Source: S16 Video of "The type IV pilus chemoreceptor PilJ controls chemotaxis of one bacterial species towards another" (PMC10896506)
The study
P. aeruginosa moves over surfaces by twitching, that is, by extending, attaching and retracting type IV pili. The authors mutate parts of a putative pilus chemosensory system, Pil-Chp, including its predicted receptor PilJ, and film single cells alone or with Staphylococcus aureus to test what these parts do in movement and in response to the other species.

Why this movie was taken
It shows the mutant pilJ ΔLBD1-2, which lacks the periplasmic part of PilJ with both predicted ligand binding domains (residues 39-303) but keeps the transmembrane and cytoplasmic parts. The cells are alone, with no S. aureus. Single-panel phase contrast, 100x oil objective; bacteria are dark rods between a coverslip and an agarose pad. There is no fluorescent marker. Images were taken every 1 s and every 40th is shown, so frames are 40 s apart. The printed clock (h:min:s, post-inoculation) runs from 2:20:33 to 4:59:53. Scale bar 10 µm.

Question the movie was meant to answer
Without the predicted ligand binding domains of PilJ, how do single cells and groups of cells grow, arrange themselves and move on the surface over time?

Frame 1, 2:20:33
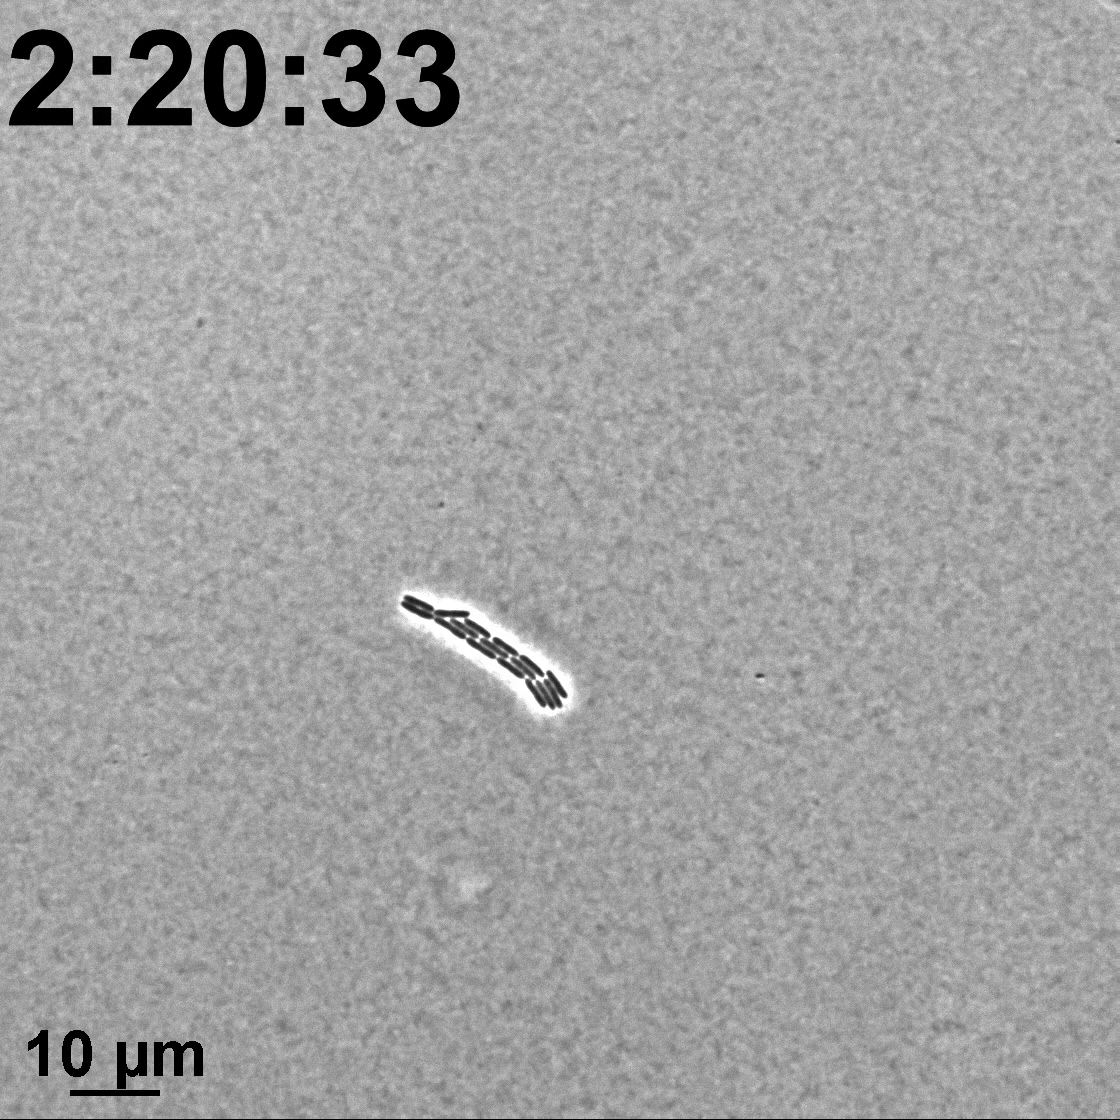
This microcolony of *P. aeruginosa* pilJ ΔLBD1-2 is packed into a narrow raft, with roughly 16 rods aligned side by side and end to end and no other bacteria in view. If one founder gave rise to them all, that is about four rounds of division. The raft is about 20 µm long but only two to four cells wide, probably because daughters stay close and slide alongside one another as they lengthen. The dark, uniform rods, about 3 µm long, look intact, and closely apposed poles suggest recent divisions.

In other work, P. aeruginosa twitches by extending pili, mostly from its poles, with the motor PilB, attaching them, and retracting them with PilT and PilU. PilJ resembles a chemoreceptor and signals through the kinase ChpA to the response regulators PilG and PilH, tuning pilus activity and cAMP. This mutant keeps PilJ's membrane and cytoplasmic parts but lacks the periplasmic region thought to sense input, so signalling could be lost, locked at one level or merely blind to some cues.

The movie tests whether such cells stay as a raft, leave singly or move as groups. The pili are invisible here, and a single frame cannot show whether these cells are moving.

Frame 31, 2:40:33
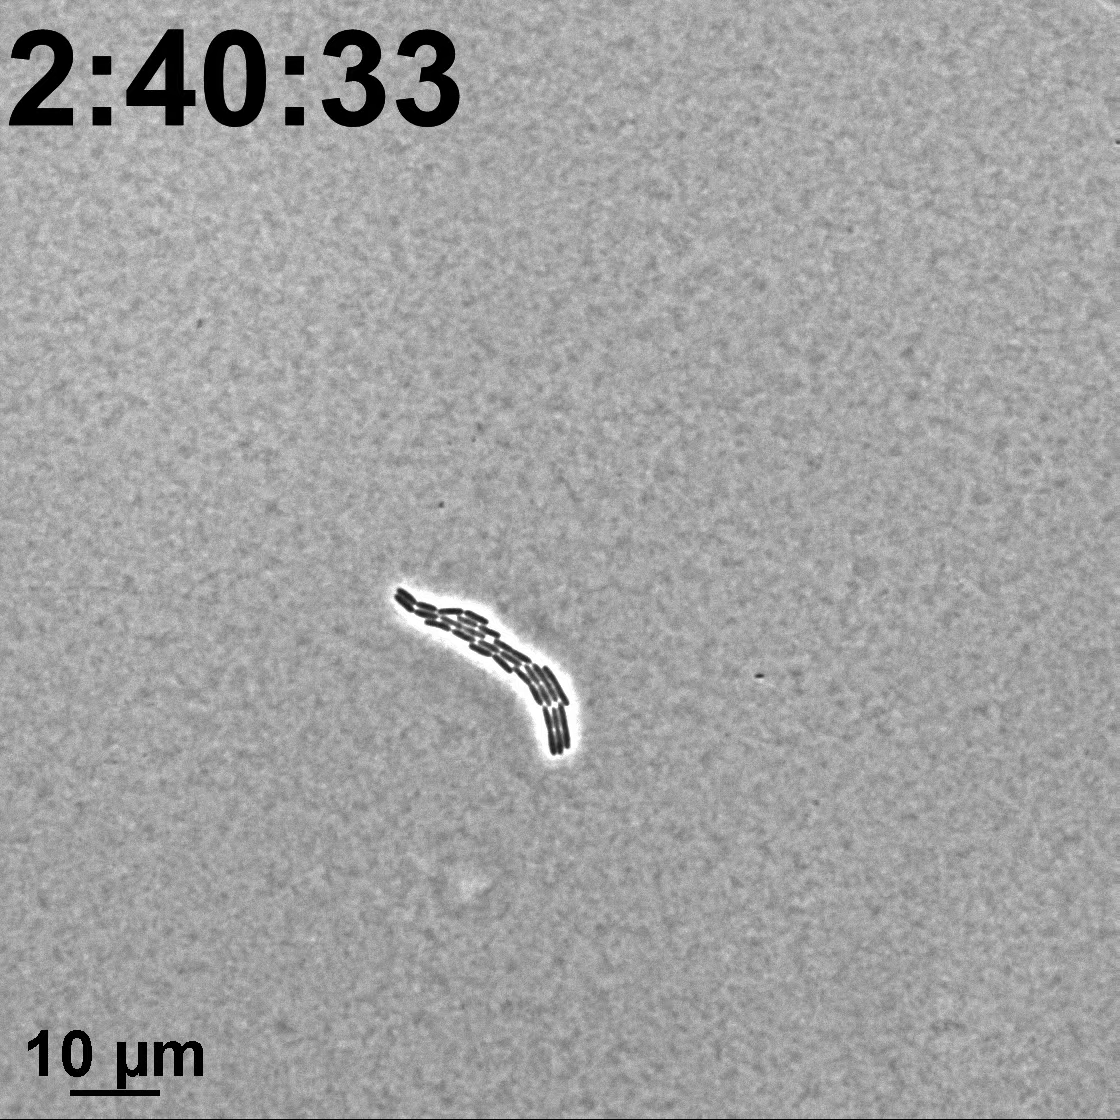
The raft is growing and dividing as a cohesive group, and no cell has left it over these 20 minutes. The rods lengthen and new gaps split many of them, so cell number rises from about 16 to roughly 25, although tight packing makes the count approximate. The raft reaches about 27 µm along its curve, and its middle thickens where an obliquely lying cell and its neighbours lengthen and divide. The mutation therefore does not block growth or division in this colony.

The two ends behave differently. One barely advances, while the cells at the other move outward by about 5 µm and swing round to bend the raft, with the bend obvious by 2:30:33. The average, about 0.25 µm/min, could come largely from cells elongating, dividing and pushing along their shared axis. Between 2:29:13 and 2:29:53, however, one outermost rod slides about 1.5 µm past its neighbours, far faster than a cell lengthens. That jump fits a pilus pull by this cell or a sudden release of packed growth stress, so even the quiet raft may not be moved by growth alone.

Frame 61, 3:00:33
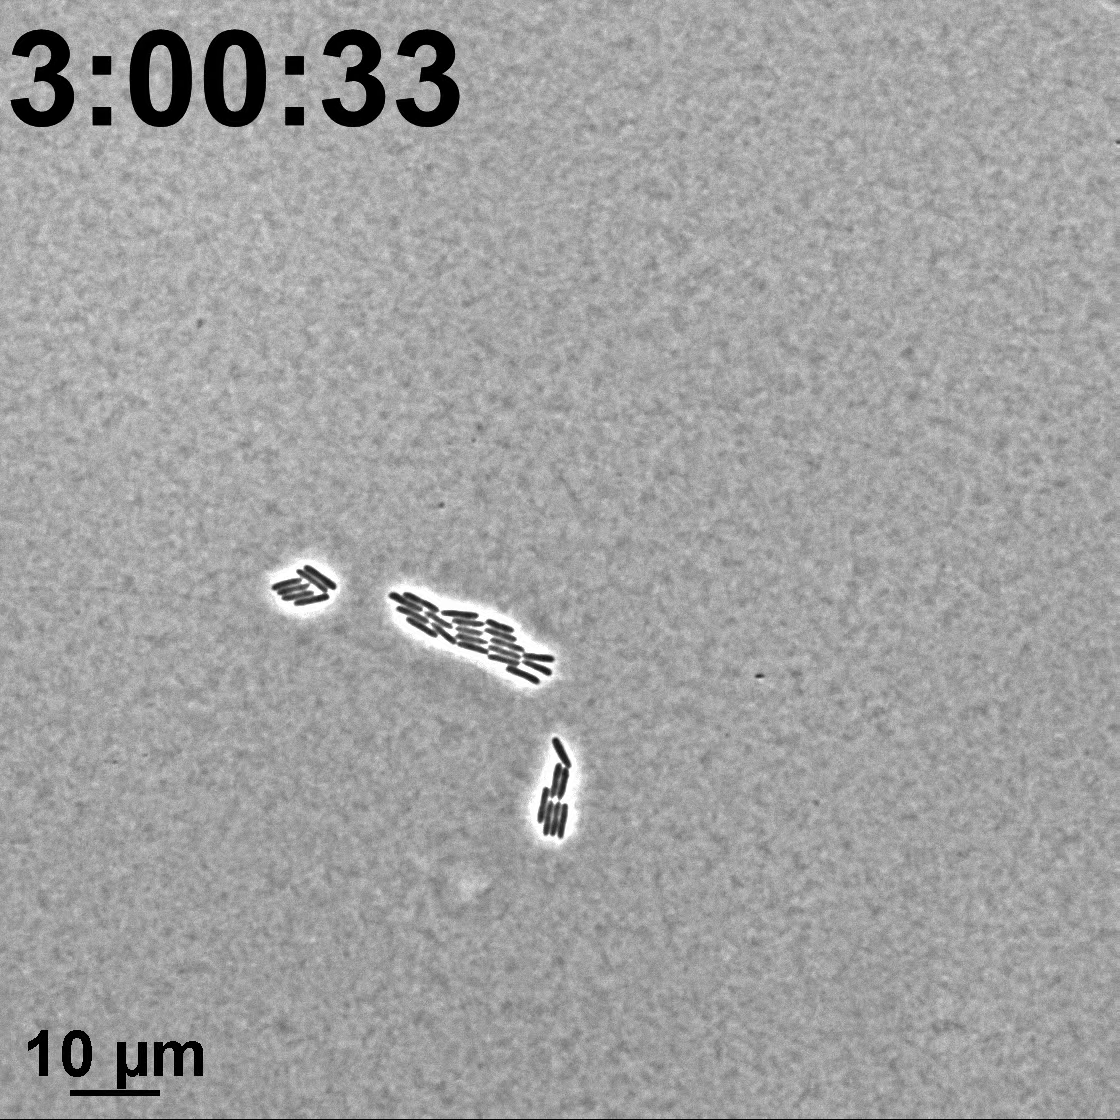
The mutant cells have switched from slow spreading to active movement, and they move as groups. Until 2:53:53 the raft stays whole as cells lengthen and divide, with some wedged crosswise at its bend, probably by growth pressure. By 2:57:13 about six cells have left one end together and lie roughly 10 µm away, at least 3 µm/min and over ten times the earlier creep; they then nearly stop. By 3:00:33 the rest has split too: about 20 cells shift toward the first group, while about eight move the opposite way.

Growth can buckle a raft but hardly carries a packet that far in minutes, and drift would not send pieces in opposite directions past stationary specks. Pilus retraction is the likeliest engine, so losing PilJ's periplasmic region probably leaves working pili. Neighbours stay side by side, perhaps held by pilus contacts, matrix or capillary forces, and no lone cell has left.

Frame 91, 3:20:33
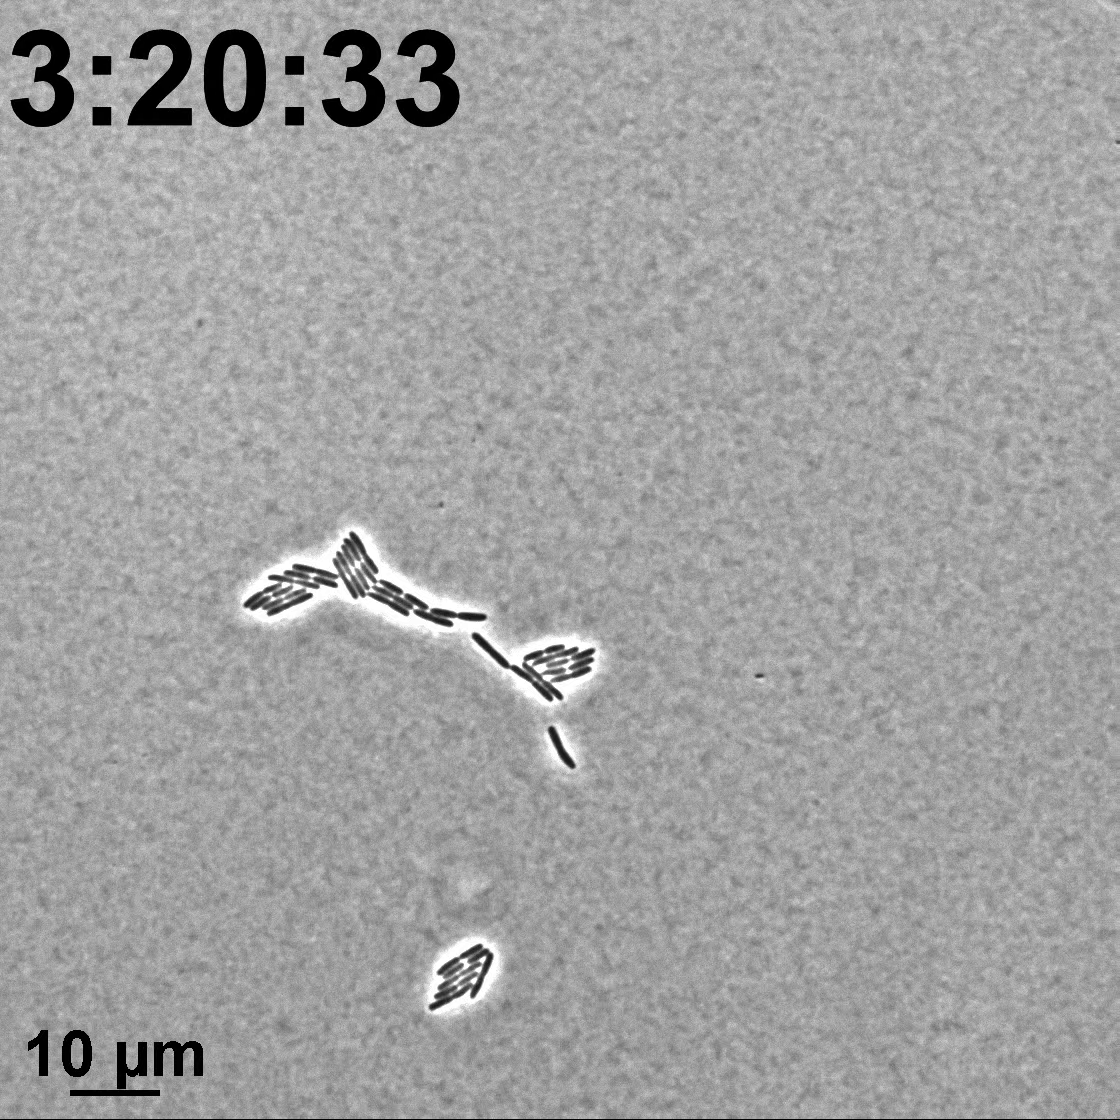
The mutant cells move in a short burst as a group, then settle and go back to growing. The packet of about seven rods that had split away keeps travelling until about 3:09, covering roughly 20 µm at up to about 5.5 µm/min, then stays put while its cells divide and repack. Pilus retraction is put at about 0.7 µm/s in other work [PMC5385500], so this slow net travel suggests intermittent or opposing pulls.

The packet leaves one rod behind by 3:03:53. That rod lengthens from about 3.5 to 5 µm without travelling, so the first lone cell was stranded rather than an explorer. It may lack active pili or need neighbours, but one cell cannot decide.

The main raft's near end runs about 3 µm toward the first group within 40 s, by 3:01:13, too fast for growth. By 3:03:53 the raft is drawn out into two clusters joined by a thin, partly broken chain, as if tugged from both ends. It then barely travels. Growth and slight turning close the rest of the gap to the first group by about 3:13:53, and one block of rods swings crosswise.

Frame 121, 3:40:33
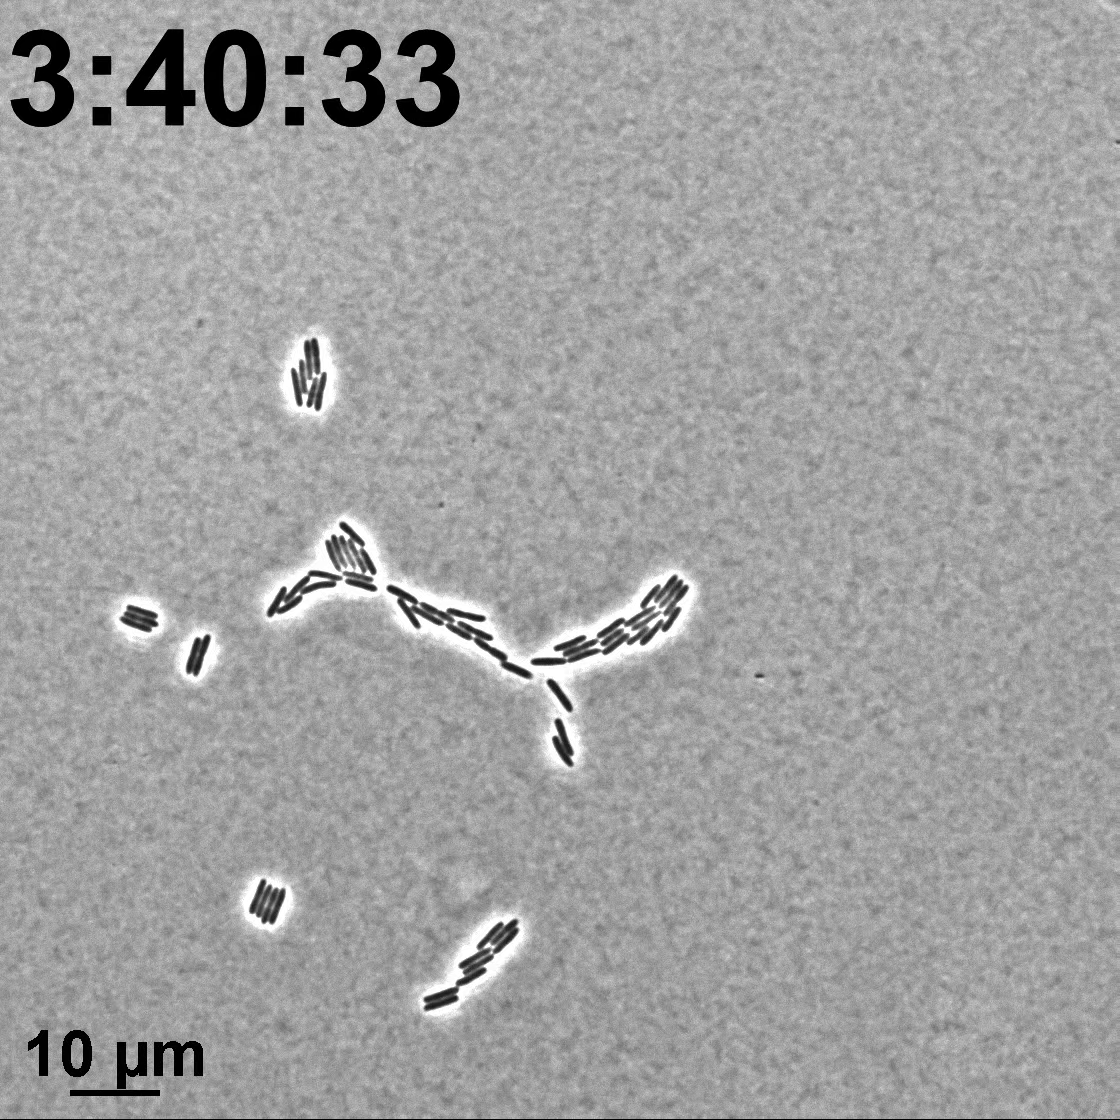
The mutant cells have entered a second round of group movement, so their earlier settling was only a pause. After a quiet few minutes, several clusters stretch into chains of staggered rods, then break. From the distant group, four side-by-side rods leave by 3:31:53 and travel at about 2–3 µm/min on average, with spurts to about 5 µm/min, turning with their path so they keep moving lengthwise. The main raft parts in two by 3:37:13. About seven rods then pull off one half in another direction at about 4–7 µm/min, while an arm of the other half advances about 10 µm.

Growth cannot carry detached packets across open surface, so this strengthens the case for working pili. Where one chain snaps, the outer five cells stay put while those behind draw back toward the raft, as if pulled both ways; the five later separate into three and two.

Movement still happens mostly in groups, but the stranded rod was not permanently fixed. It divides by about 3:31:53, and a rod from the raft slides in beside its daughters by 3:32:33. One daughter has left by 3:39:53, apparently to rejoin the raft, while the other stays with the newcomer. Contact with a neighbour may have helped, or pilus activity may simply vary from cell to cell and over time.

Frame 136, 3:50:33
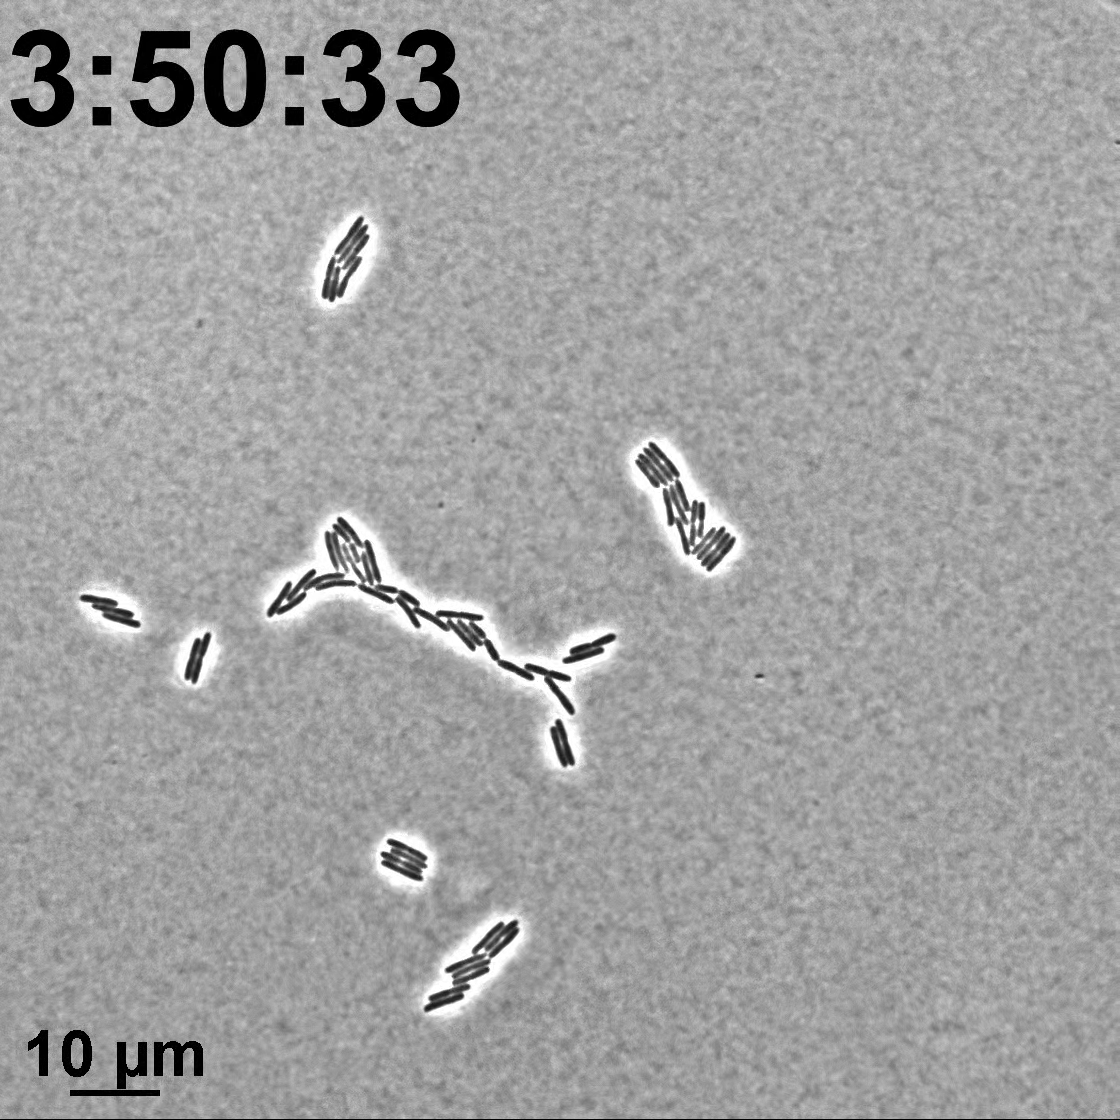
The mutant cells keep migrating in groups, and individual groups start, stop and turn at different times. The raft's advancing arm swings round and tears off by 3:43:53 as a packet of a dozen or more rods, travelling at about 4 µm/min. Two or three rods left at the break stay put. The packet's front creeps on until about 3:47:13 while a crosswise block holds its rear, so it stretches, narrows in the middle and stalls. The seven-rod packet also moves at about 4 µm/min, then slows sharply.

The four-rod packet waits, then covers about 17 µm, curving back toward the group it left. Its rods rotate steadily with the path, so the same poles probably keep leading and the packet makes a wide U-turn. It therefore changes heading without needing a switch in which poles have active pili. One return does not show attraction.

In the remaining raft, gaps open and close as rods shuttle between clusters, so links are reversible. Several small groups barely travel, so activity remains uneven across this one colony.

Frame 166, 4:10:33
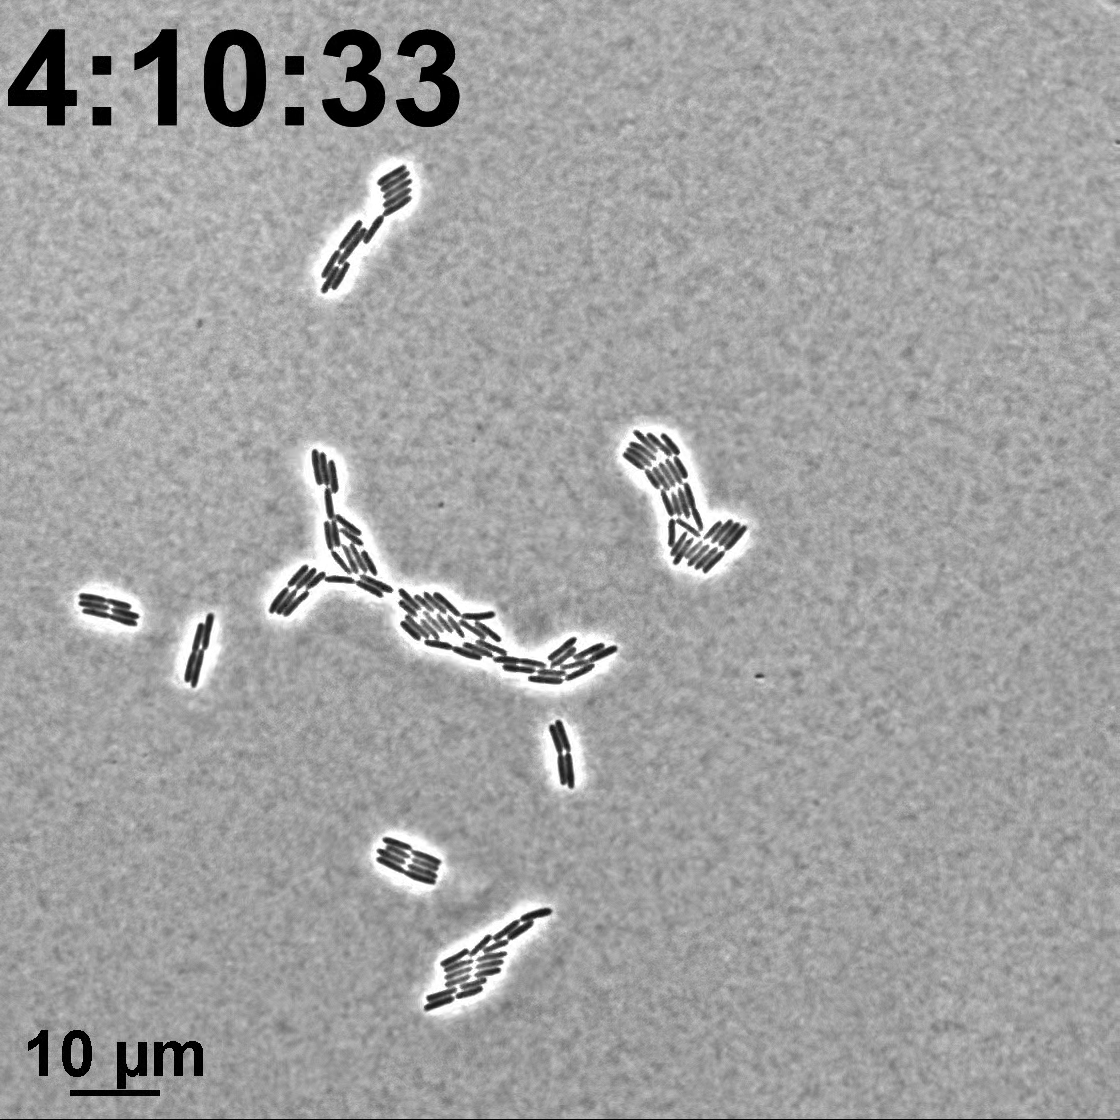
The mutant colony spends most of this interval growing, with only scattered jumps, then stretches and reconnects more actively after about 4:02. The main raft's thin chain snaps by 3:53:53, and both sides stay apart for about a quarter of an hour while their rods lengthen and divide. After 4:09:13 rods from the raft close the small remaining gap and rejoin the far cluster, while a new break opens behind them. Two diagonal rods of that cluster link with a neighbouring pair by about 4:02:33, then withdraw to the cluster by 4:05:13. Links between groups therefore break and re-form repeatedly.

Elsewhere, front cells move while rear cells stay. Two rods lead a new arm from the raft, advancing about 5 µm by 4:03:53, then slowing. The former seven-rod packet shifts about 4 µm between 3:54:33 and 3:57:13, then divides in place until its front moves several µm after about 4:05, leaving one rod bridging it to a nearly stationary rear. This looks like uneven pilus pulling within a group, with growth adding slower push.

Several small groups roughly double in place by division, and the large detached packet grows and repacks without travelling far. Slow travel thus does not reflect failing growth.

